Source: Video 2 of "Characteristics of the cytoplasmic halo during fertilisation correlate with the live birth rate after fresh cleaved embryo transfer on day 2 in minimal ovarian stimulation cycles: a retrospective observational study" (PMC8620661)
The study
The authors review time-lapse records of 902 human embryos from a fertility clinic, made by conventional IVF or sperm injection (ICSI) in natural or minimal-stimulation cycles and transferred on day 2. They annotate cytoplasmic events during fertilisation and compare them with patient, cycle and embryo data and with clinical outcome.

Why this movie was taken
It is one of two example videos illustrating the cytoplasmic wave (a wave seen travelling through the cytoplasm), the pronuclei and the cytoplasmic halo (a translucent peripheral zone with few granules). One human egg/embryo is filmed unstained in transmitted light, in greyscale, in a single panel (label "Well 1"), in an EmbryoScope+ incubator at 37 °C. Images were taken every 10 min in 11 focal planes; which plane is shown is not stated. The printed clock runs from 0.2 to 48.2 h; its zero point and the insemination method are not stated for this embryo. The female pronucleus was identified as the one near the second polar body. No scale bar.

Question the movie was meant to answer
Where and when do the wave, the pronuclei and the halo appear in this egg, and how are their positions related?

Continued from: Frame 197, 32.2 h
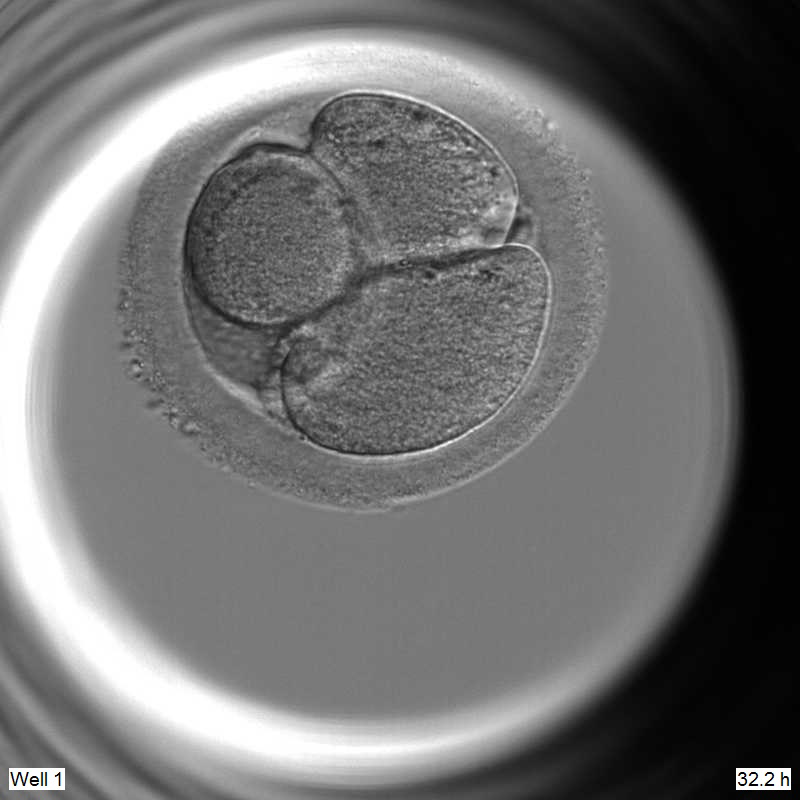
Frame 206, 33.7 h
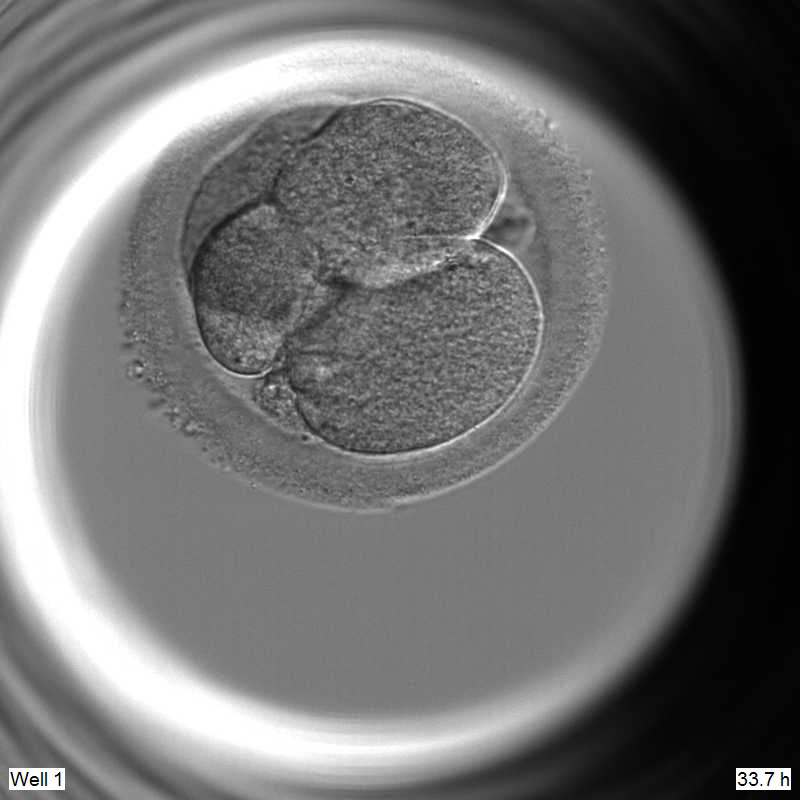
The dividing blastomere's daughters rearrange, and a fourth cell probably lies out of focus. From 32.5 h the round daughter slides along the zona toward the late-furrowing cleft, while its elongated sister rounds up, then broadens over its neighbours by 33.5 h. The dim granular area disappears from beneath the round daughter and widens on its other side. By 33.5 h a sharp edge crosses the round daughter, as if a cell behind overlaps part of it. That favours a whole blastomere over a fragment. It appeared together with the first divider's furrow, while the larger blastomere has kept its smooth, undivided outline, so the first divider more likely produced three cells than the larger one divided out of plane. Direct division of one blastomere into three, usually through a tripolar spindle, is known in human embryos [PMC5575028], but no spindle is visible here and a large fragment remains possible.

Granules withdraw from the polar-body-side cortex of the elongated daughter, leaving a clear cap at 32.5-32.9 h that refills by about 33.5 h. The similar cap after first cleavage suggests a recurring post-mitotic aster effect. The small bodies persist at the late-furrowing cleft, favouring fragments over transient blebs. No nucleus is clear.

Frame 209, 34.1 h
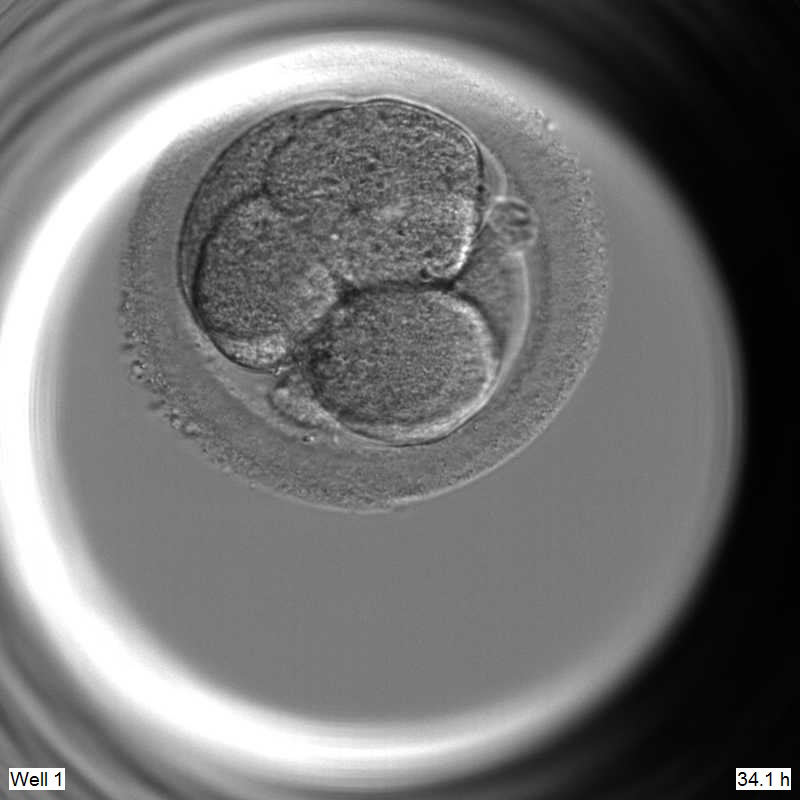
The larger blastomere, the one that inherited the round body, completes its own division about 2 h after its sister, and about 3.4 h after its nuclear patch vanished. If both nuclei really broke down together, this cell spent about twice as long in mitosis. It is a single smooth mass at 33.8 h, but by 34.0 h a round daughter is separated from a second granular cell that curves behind it, out of focus, beside the polar body. The crescent shape suggests overlapping cells and an axis tilted through the focal plane, which could have hidden the furrow; the 10-minute sampling could also have missed it.

The embryo therefore has at least four cells, and five if the dim area behind the first divider's daughters is a whole blastomere. That area was already there while this blastomere was undivided, so it is either a third product of the first divider or an out-of-focus part of one of its daughters.

Granules thin along the round daughter's cortex facing its sister, resembling the earlier post-mitotic caps and probably reflecting midzone or aster exclusion. The upper daughter of the first division presses toward the new pair and gains a pale polar-body-side margin by 34.1 h. No nuclei are clear.

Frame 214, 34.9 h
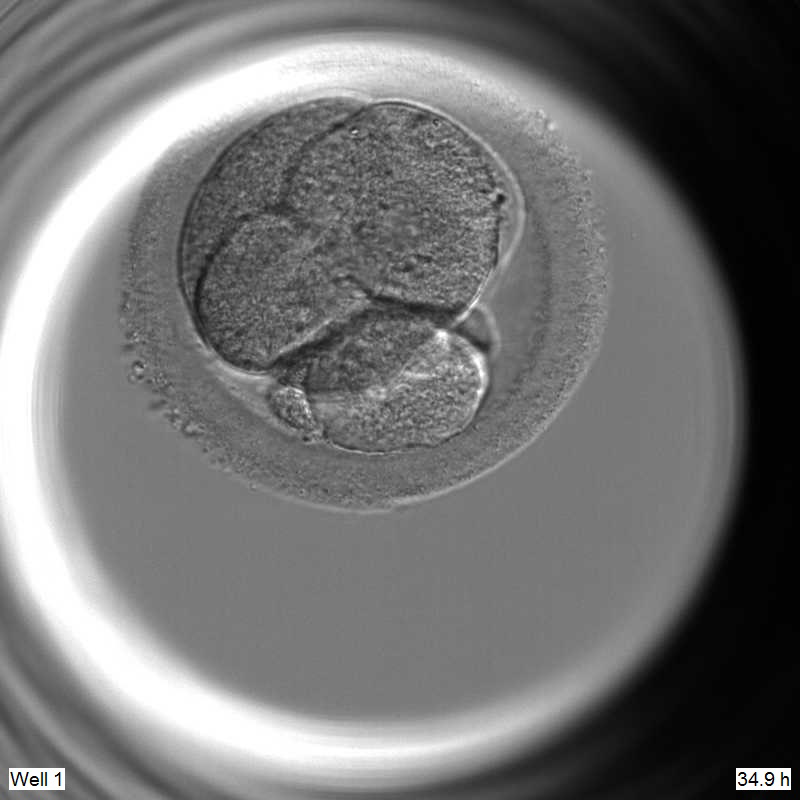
The embryo repacks its blastomeres after the second round of cleavage, with no new furrow visible. The polar body slides along the zona to the cleft between the upper and lower cells by 34.6 h, then largely leaves view by 34.9 h, so the contents are probably turning within the coat as adhesion and cortical tension settle the contacts.

The most recently divided pair moves most. Its crescent-shaped cell disappears from the polar-body side while a boundary sweeps inward across the round daughter, leaving a dark strip beside the upper cells and a paler granular part outside. This is probably one sister overlapping the other rather than a granule-free cap, because the pale part is granular and sharply edged.

In the first divider's upper daughter, the pale margin refills by about 34.3 h, so that cap was transient. This daughter rounds toward the polar-body side, and the dim area behind widens with a clearer edge, modestly favouring a separate cell. A faint patch at its centre may be a nucleus re-forming, but no envelope is clear.

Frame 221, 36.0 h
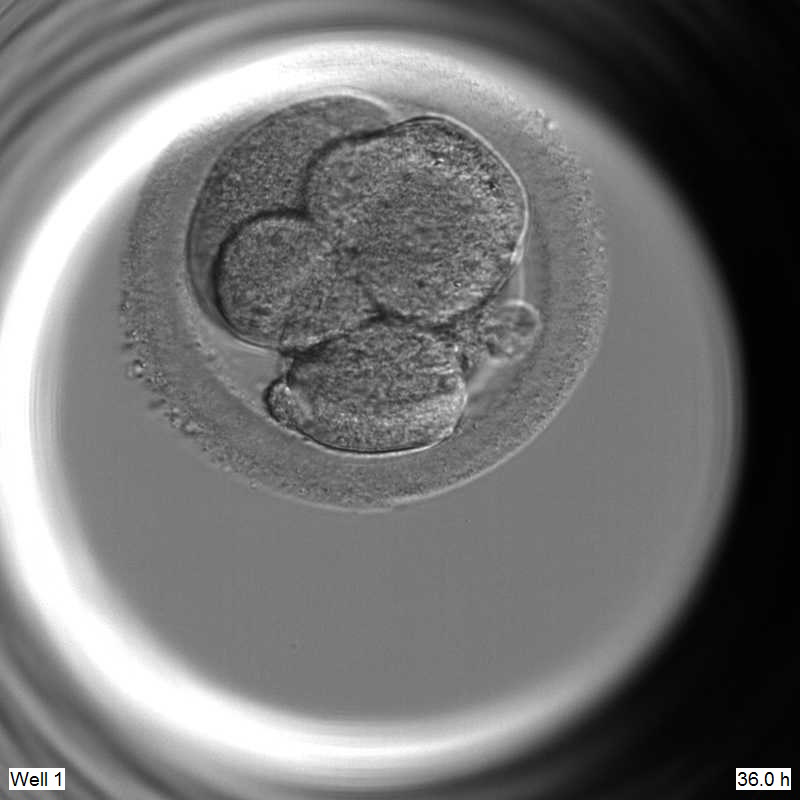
The embryo keeps settling its contacts after the second cleavages, without a new furrow. The first divider's visible daughters round up and notches deepen between them, mostly from 35.4 h, while space opens between the smaller daughter, the lower cell and the zona. Cortical tension outweighing adhesion would explain this; in human embryos, firm compaction normally comes days later.

The dim cell behind them now has a smooth outer edge and sharp boundaries, which further favours a whole blastomere. It can be followed back to before the larger blastomere divided, so it cannot be the hidden sister of the lower cell. The first divider has therefore probably given three cells, and with the lower cell and its overlapped sister the count is probably five; four remains possible if the dim cell is joined out of plane to one of its neighbours.

In the lower cell, the overlap boundary moves outward and the pale part shrinks to a strip; a granule-free cap would not behave this way. The polar body returns to view by 35.2 h and moves away from the cleft, with granular material, perhaps a fragment or cell edge, appearing beside it. The larger upper daughter shows a finer central zone and coarser outer cortex, possibly overlap by a cell behind it or organelle sorting; no nuclei are clear.

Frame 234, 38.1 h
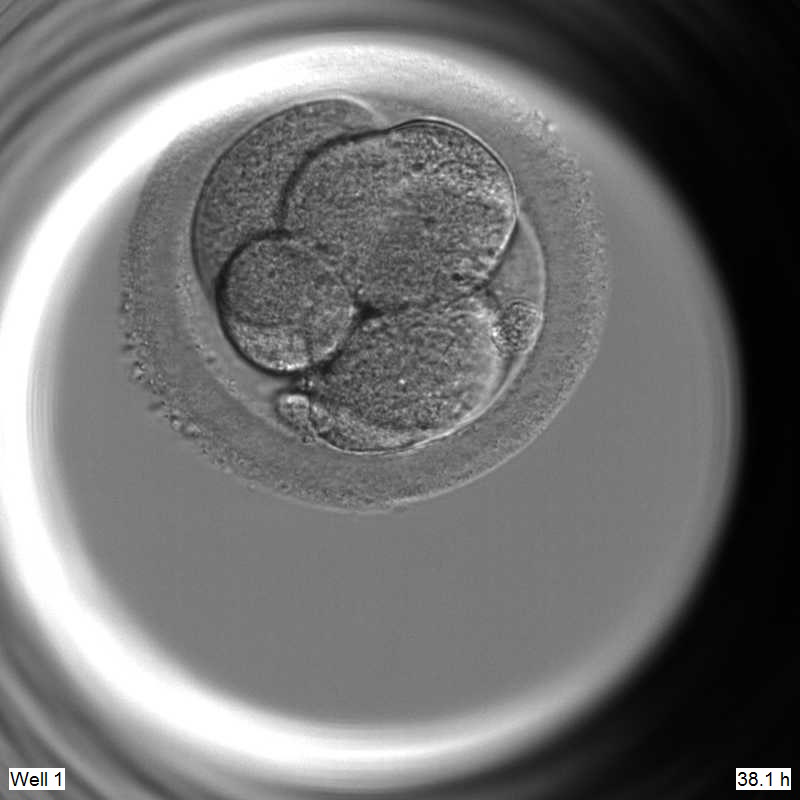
The embryo stays in a post-cleavage pause: its blastomeres round up and slide into new contacts, and none divides. The smaller upper daughter changes steadily, becoming almost circular by 37.5 h, while a dark triangular gap opens where it meets its sister and the lower cell. Cortical tension still appears to outweigh adhesion, with no sign of compaction.

The lower cell spreads toward the polar body, mostly by 37.0 h, and takes up the place of the granular material there, which was therefore probably its own edge rather than a fragment. Sharp lines now cross the smaller daughter, suggesting that part of the lower cell or another membrane overlaps it. The larger upper daughter extends farther over the dim cell, whose lasting smooth outline still supports a whole blastomere and so a third product of the first divider.

The larger daughter keeps its finer interior and coarser polar-body-side cortex for two hours, but a bright curved line now separates them. An optical edge of this kind suits a cell lying behind it, perhaps the lower cell's hidden sister, better than stable organelle sorting. The bodies at the late-furrowing cleft persist as probable fragments. No nuclei are clear.

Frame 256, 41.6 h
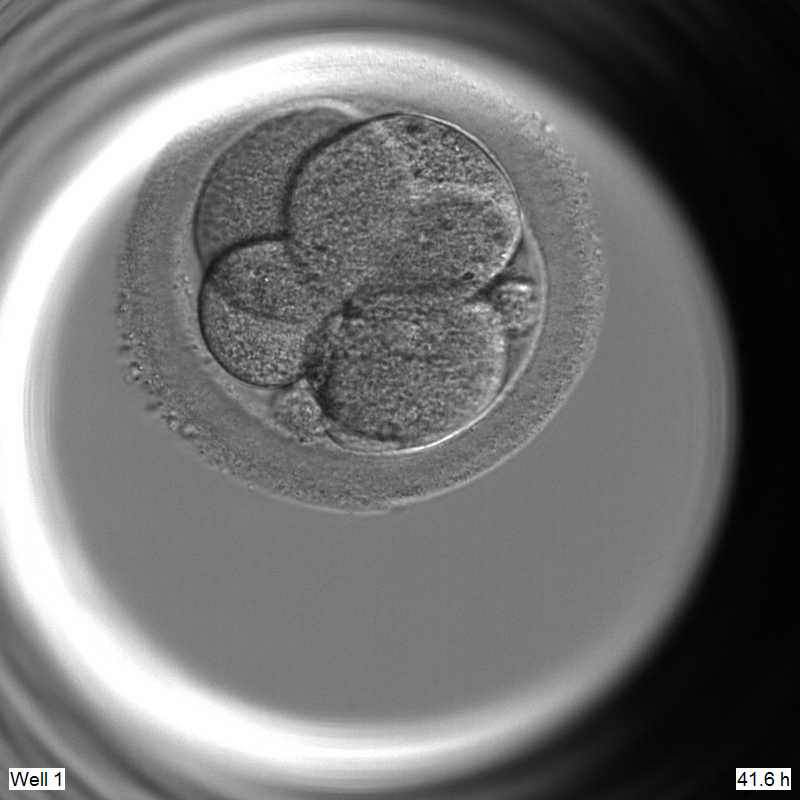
The embryo remains in its post-cleavage interphase, with no furrow, while its blastomeres settle into a close packing of probably five overlapping cells. The smaller upper daughter slides along the zona toward the late-furrowing cleft, and the dark central gap narrows by 41.6 h, as contacts rearrange without compaction.

Curved edges sharpen inside the cells, mostly by 40.5 h. The one crossing the smaller daughter runs on from the dim cell's outline, so the dim cell, rather than the lower cell as I suggested, probably lies behind it. In the larger daughter, an arc now frames the coarse region, probably where nothing lies behind it. The arc runs above the lower cell's own in-focus border, so the cell behind is more likely the lower cell's hidden sister than the lower cell itself. This supports overlap over organelle sorting and keeps five blastomeres likelier than four, although depth cannot be measured in this plane.

The lower cell rounds away from the zona at its base. Beside it, the late-furrowing-cleft bodies form a larger granular cluster, probably fragments gathering or more membrane being shed. No nuclei are clear.

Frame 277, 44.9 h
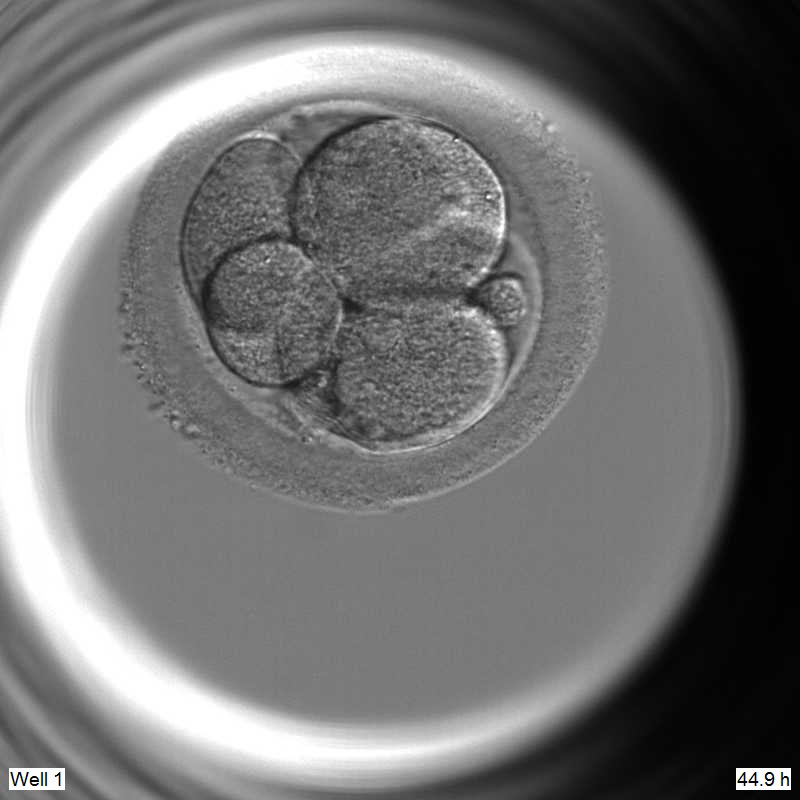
The embryo repacks again while at least one cell rounds up, but no furrow is visible. The dim cell stays spread along the zona until 42.7 h, then retracts abruptly within one 10-minute interval, by 42.8 h, opening space beside the larger upper daughter. By 44.9 h it is a narrower, sharply outlined oval. Higher cortical tension, perhaps pre-mitotic rounding about 10 h after the last divisions, could explain this. So sudden a retraction would also fit a division out of plane, or sliding behind its neighbours, so the count is five or more.

The smaller daughter becomes a nearly complete circle by 42.7 h, crossed by two overlap edges, one from the dim cell and one from the lower cell or its hidden sister. In the larger daughter, the framed coarse region dissolves as the contacts shift, and an arc briefly follows its outer margin at 43.8 h. This supports overlap rather than organelle sorting.

The late-furrowing-cleft cluster stretches into strands, suggesting that its fragments or membrane remnants stay tethered to nearby surfaces. No nuclei are clear.

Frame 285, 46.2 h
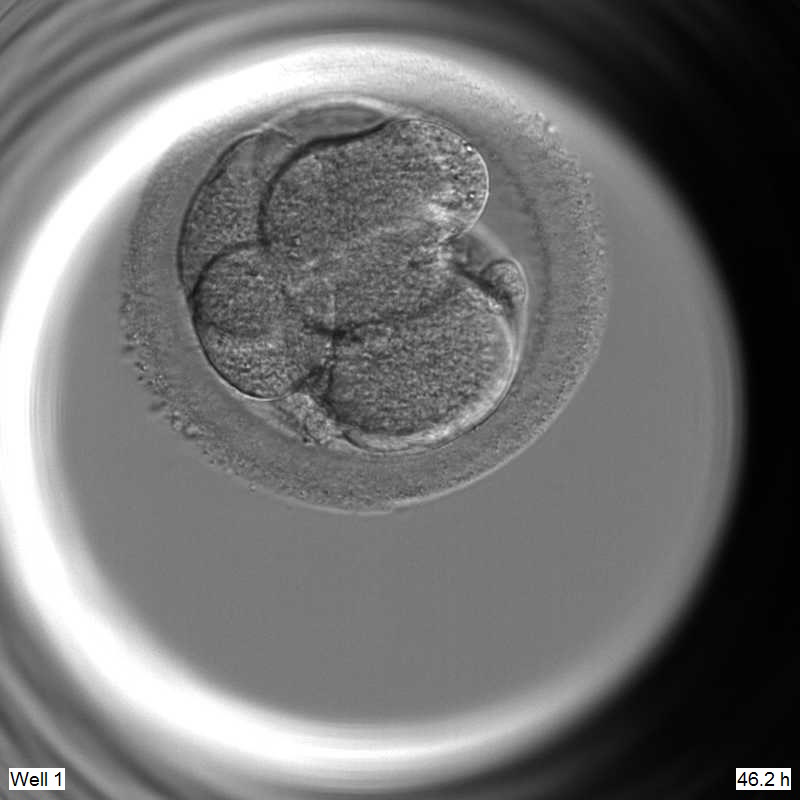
The larger upper daughter of the first divider probably begins cytokinesis, the first visible sign of the third cleavage round. It stays almost circular to 46.0 h, but by 46.2 h it pulls in on two sides: its membrane sinks away from the zona opposite the polar body, and a sharper notch opens beside the polar body, crossed by strands that may be membrane tethers. In other work, an actomyosin ring constricts this fast, and uneven ingression would repeat the lopsided first cleavage. Pre-furrow cortical contraction, or a hidden neighbour dividing and pushing, could look similar, and no separated daughters are visible.

The dim cell keeps its size and gains folded, paler margins at its tip from 45.4 h instead of rounding further, which weakens my suggestion of pre-mitotic rounding there. The smaller daughter spreads slightly inward and the lower cell toward the polar body, perhaps accommodating the shape change. The late-furrowing-cleft cluster gathers back into a granular clump by 45.4 h, consistent with tethered fragments. No nuclei are clear.

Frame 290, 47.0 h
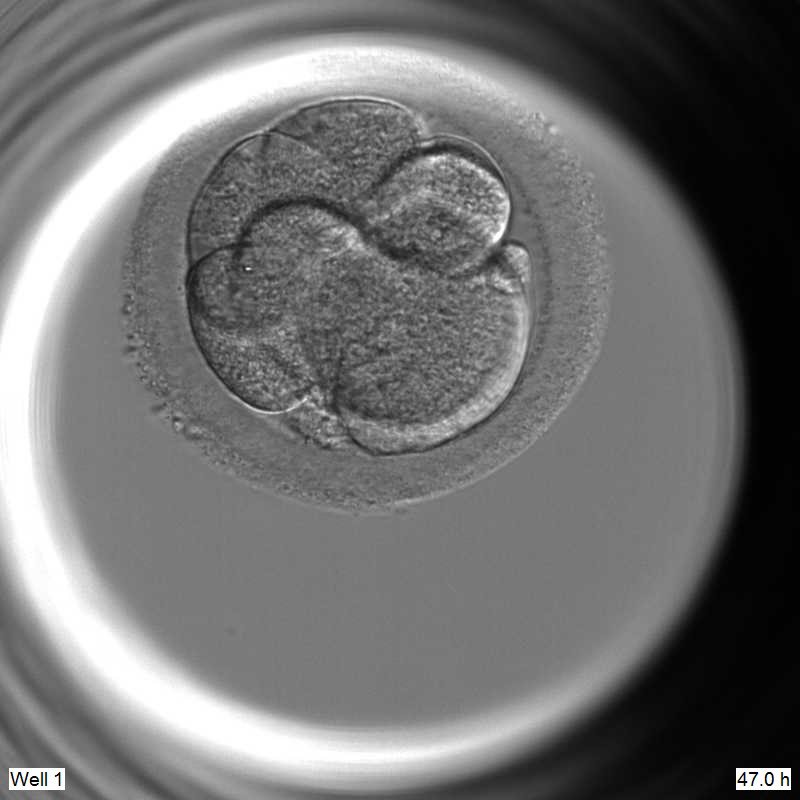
The embryo enters its third cleavage round, and the larger upper daughter completes division quickly. The notch opposite the polar body deepens by 46.3 h, and by 46.5 h a rounded daughter stands apart beside the polar body. Its sister probably lies farther inward, overlapping the lower cell: their old boundary breaks up and fades by 46.8 h, more likely through tilt or overlap than fusion. The strong contraction at 46.2 h was therefore furrowing.

Granular cytoplasm also fills the gap beneath the zona by 46.3 h, first appearing continuous with the dim cell, then sharpening by 47.0 h into a separate dome. The dim cell keeps the outline it had before, so the dome is probably not half of it. Another product of the larger daughter, a hidden cell displaced by that division, or an unseen earlier division of the dim cell could supply it. The embryo thus has at least six blastomeres.

The new daughter rounds and presses against the polar body, which is squeezed toward the zona. A band crossing that daughter suggests overlap; no nuclei are clear.

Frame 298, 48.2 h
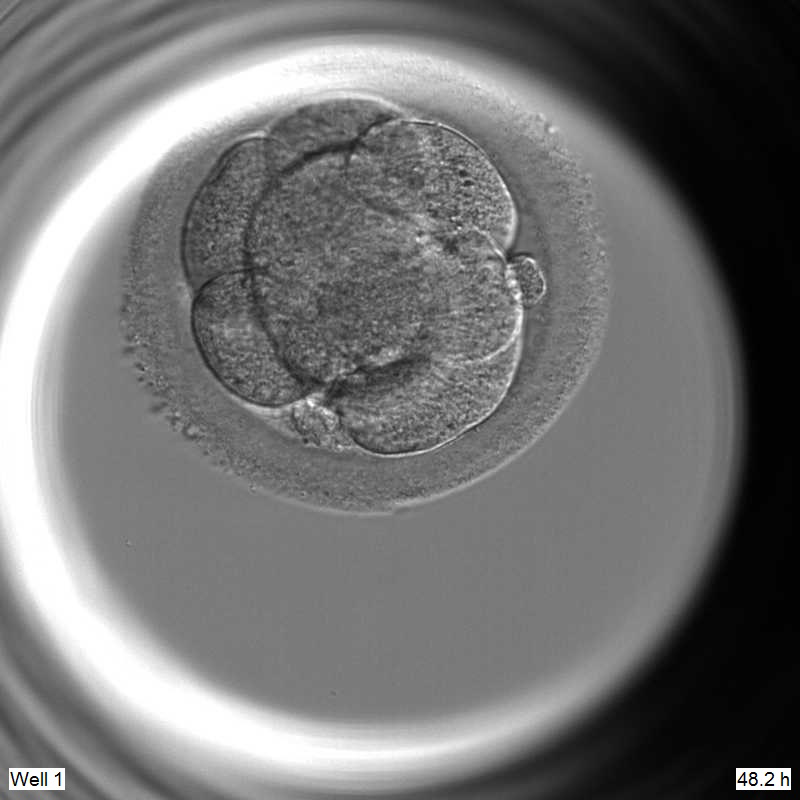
The embryo continues its third cleavage round, and the lower cell may be dividing. It stays broad until 47.5 h, edged by a thin pale strip of granular cytoplasm against the zona, probably part of a cell behind it. By 47.6 h a cleft opens beside the fragment cluster, the broad cell's border springs inward and the strip is exposed as a crescent, a sharply bounded cell by 48.2 h. So sudden a change suits cytokinesis or contraction of the front cell. Because the strip was there beforehand, the crescent could be the hidden neighbour uncovered rather than a new daughter.

Curved outlines now cross the centre, too wide for one blastomere and so probably two overlapping cells. One may be the inner sister of the larger daughter's division, supporting that overlap. I estimate seven blastomeres, perhaps eight, with the smaller daughter apparently undivided.

The daughter beside the polar body spreads over the upper dome as contacts settle, without compaction. The polar body rounds up by 47.1 h and bulges toward the zona, so squeezing only deformed it. No nuclei are clear, so re-entry into interphase cannot be confirmed.

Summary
A human egg finishes meiosis, assembles two pronuclei and cleaves inside its zona. Coarse granules are already denser in one half by 0.4-0.7 h. From about 2 h they move as a band through the centre, reaching the opposite half by about 5.3 h. Meanwhile the cortex contracts locally and a small body, almost certainly the second polar body, emerges at 3.1-3.5 h. Pronuclei appear at about 6.2-7.1 h in the finer cytoplasm the band left behind, enlarge, press together by about 12 h and move inward. Aster microtubules with dynein probably move both organelles and pronuclei, but neither is visible. The pronuclei disappear within about 20 minutes at 19.1-19.4 h, granules disperse, and a furrow divides the zygote at 21.3-21.8 h. Both blastomeres seem to lose their nuclei at about 30.5 h but divide asynchronously, by 32.2 and 34.0 h, giving probably five cells, three of them from the first divider. They rearrange without compacting. A third round starts at about 46.2 h. By 48.2 h I estimate seven or eight cells, though overlap makes the count uncertain.

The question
The movie answers most of this. The order is clear: the wave (about 2-5.3 h) precedes the pronuclei. It starts in the half where the pronuclei will form and ends in the opposite half, while the egg holds still, so a focus change does not explain it. The companion example egg shows the same order: granules collect on one side and the pronuclei appear in the finer region opposite. The halo's position changes: a clear rim opens on the pronuclear side by about 5 h, as the wave leaves and before a pronucleus is visible, and refills after about 9 h; by 14.3-15.3 h granule-poor cytoplasm lies outside the granule arc, opposite the pronuclei. It narrows after pronuclear breakdown (19.4-21.3 h). Shared microtubule transport would explain these links, but unstained embryos in one plane cannot establish mechanism or three-dimensional position.

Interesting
1. The pronuclei differ at 15.3 h: a few large, probable nucleolar precursors line the interface in the one nearer the polar body, while many small ones stay scattered in its partner. The partner may lag in chromatin clustering. The pattern is clear, its cause and parental identity less so. Live DNA and nucleolar labelling in donated or bovine zygotes, followed to chromosome segregation, would test this.

2. The first furrow starts beside the polar body and cuts the opposite side later (21.3-21.6 h). In monkey ICSI zygotes it instead starts near the former male pronucleus and progresses toward the polar body [PMC6814755]. An off-centre spindle could signal to the nearer cortex first. The asymmetry is convincing, the cause speculative. Imaging spindle and active RhoA, then displacing the spindle in animal zygotes, would test it.

3. Granule-free caps appear after some cleavages and refill within about an hour (32.5-33.5 h; a pale margin at 34.1-34.3 h). Post-mitotic asters may clear organelles as in the halo. I am moderately confident in the caps, less in the link. Labelling microtubules and mitochondria, with brief depolymerisation, would test it.

